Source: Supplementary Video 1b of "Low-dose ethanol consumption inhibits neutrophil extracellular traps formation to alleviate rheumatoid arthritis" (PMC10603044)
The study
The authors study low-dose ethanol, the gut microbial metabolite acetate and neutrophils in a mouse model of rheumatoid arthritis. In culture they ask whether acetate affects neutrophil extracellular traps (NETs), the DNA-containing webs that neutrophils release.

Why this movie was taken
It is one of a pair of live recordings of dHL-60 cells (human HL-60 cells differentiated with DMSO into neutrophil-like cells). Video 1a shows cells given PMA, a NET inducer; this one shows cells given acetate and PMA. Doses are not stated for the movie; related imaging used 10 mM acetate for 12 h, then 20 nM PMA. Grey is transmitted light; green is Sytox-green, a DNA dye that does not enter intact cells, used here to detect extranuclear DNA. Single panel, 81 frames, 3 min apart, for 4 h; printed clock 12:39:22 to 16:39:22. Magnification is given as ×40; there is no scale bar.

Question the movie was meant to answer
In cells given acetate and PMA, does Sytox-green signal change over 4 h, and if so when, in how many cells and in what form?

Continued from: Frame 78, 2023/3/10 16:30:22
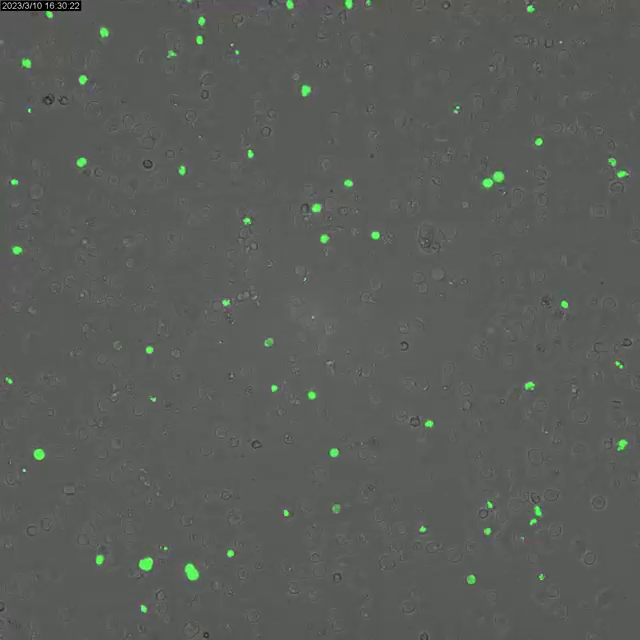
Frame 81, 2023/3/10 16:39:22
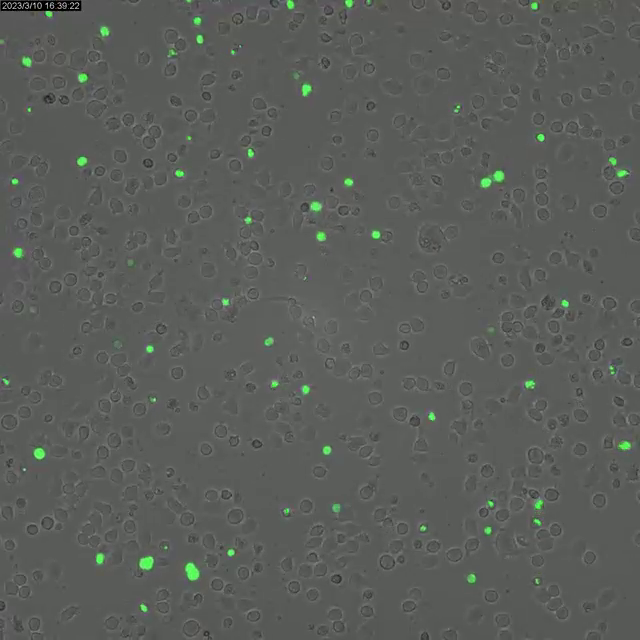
The dHL-60 population ends the four hours with most membranes still closed, while single cells go on dying. Four weak Sytox-positive spots are present by 16:36 and persist: one above the centre, two left of it and one beside a right-hand cluster. They appear as intact neighbours regain crisp outlines, against the focus trend that inflated earlier counts, so early leakage is likely, although floating fragments remain possible. The faint ring farther left, provisional at 16:30, also persists, and the diffuse lower-centre body stays within its rounded outline.

Stained bodies have risen from about ten to roughly 60 among several hundred cells, about half of the rise in the last hour. They remain compact, rounded or fragmented, without webs, so slow leakage after apoptosis probably explains many of them. In the companion recording with PMA alone, stained bodies rise from about 25 to more than 200 over the same four hours, and many are larger, merged or hazy. Acetate therefore probably restrained PMA-driven membrane failure and DNA exposure. With one field each and a lower starting count here, that is support and not proof, and strands too faint to detect cannot be excluded.

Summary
In neutrophils, PMA activates protein kinase C and NADPH oxidase. The resulting oxidants, with proteases and histone modification, can decondense chromatin until the membranes rupture. In human neutrophils given PMA, chromatin swelling began at about 56 minutes and rupture came at about 116 (PMC6138659). Sytox-green reports only the membrane breach. Nearly all of several hundred dHL-60 cells excluded it at 12:39, when about ten dead bodies were stained. Few were added through 14:36, while most of the original bodies dimmed together. Scattered leakage was clear from 14:39. Stained bodies rose from about 25 at 15:27 to 40 by 16:06 and roughly 60 by 16:39. Several arose in place from small, dark or granular unstained cells, so their membranes probably failed late in apoptosis. Others stained gradually and diffusely inside rounded outlines. No web spread from any body, and most cells kept their membranes closed. Whole-field fading of cell outlines was focus, and never lysis.

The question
Yes, Sytox-green signal changed: it stayed low for about two hours, then rose cell by cell, with about half of the gain in the last hour. Roughly 50 more bodies than at the start were stained by 16:39, a small minority of the population. They were compact, fragmented or rounded; none was web-like. Frames at 12:39, 14:36, 15:33, 16:06 and 16:39 show this. The original bodies lost over half their signal by 14:36 and regained it by 16:39, with a jump at 15:33, so onset times and middle counts are uncertain, but the start-to-end rise is sound. Whether any are NETs is answered only partly, since strands could be too faint. In the companion PMA-only movie, stained bodies rise from about 25 to 60 by 13:39, 126 by 14:39 and over 200 by 15:39, many larger or merged. This supports restraint by acetate, but from one field each, with more cells and more early deaths in the PMA-only field, and no acetate-alone control. In other work, acetate increased ionophore-driven NETosis in DMSO-differentiated HL-60 cells, while acetic acid is reported to reduce PMA-driven NETosis in blood neutrophils (PMC11354635), so the stimulus may matter.

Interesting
1. Small, dark cells precede some stained bodies. At the right edge one is round and dark until 14:39, granular at 14:54 and stained at 14:57; one at lower left stains by 14:39; a crumpled one on the right stains at 15:33. Apoptosis with late leakage is likely (moderate confidence). Annexin V, a caspase-3 reporter and a caspase inhibitor, with Sytox, would test it.

2. At least five bodies stain gradually and stay rounded, including one in the upper right (15:42 to 16:39), one among upper-left cells (from 15:51), one below the centre (from 16:03), one left of centre (from 16:24) and one in the lower centre (from 16:27). They could be necrotic nuclei, or chromatin decondensed but not expelled, as in stalled NET formation (low confidence). Citrullinated histone H3 and elastase staining, a membrane-permeant DNA dye, and NADPH oxidase inhibition would help separate these.

3. A very large, granular cell right of centre is faint at 12:39, shows dark inclusions by 14:54, is sharply outlined at 16:06, and is never visibly stained. It may be macrophage-like and engulfing dead neighbours, or a clump (low confidence). PMA can push undifferentiated HL-60 cells that way. CD11b and CD14 staining, labelled apoptotic cells and z-stacks would test this.

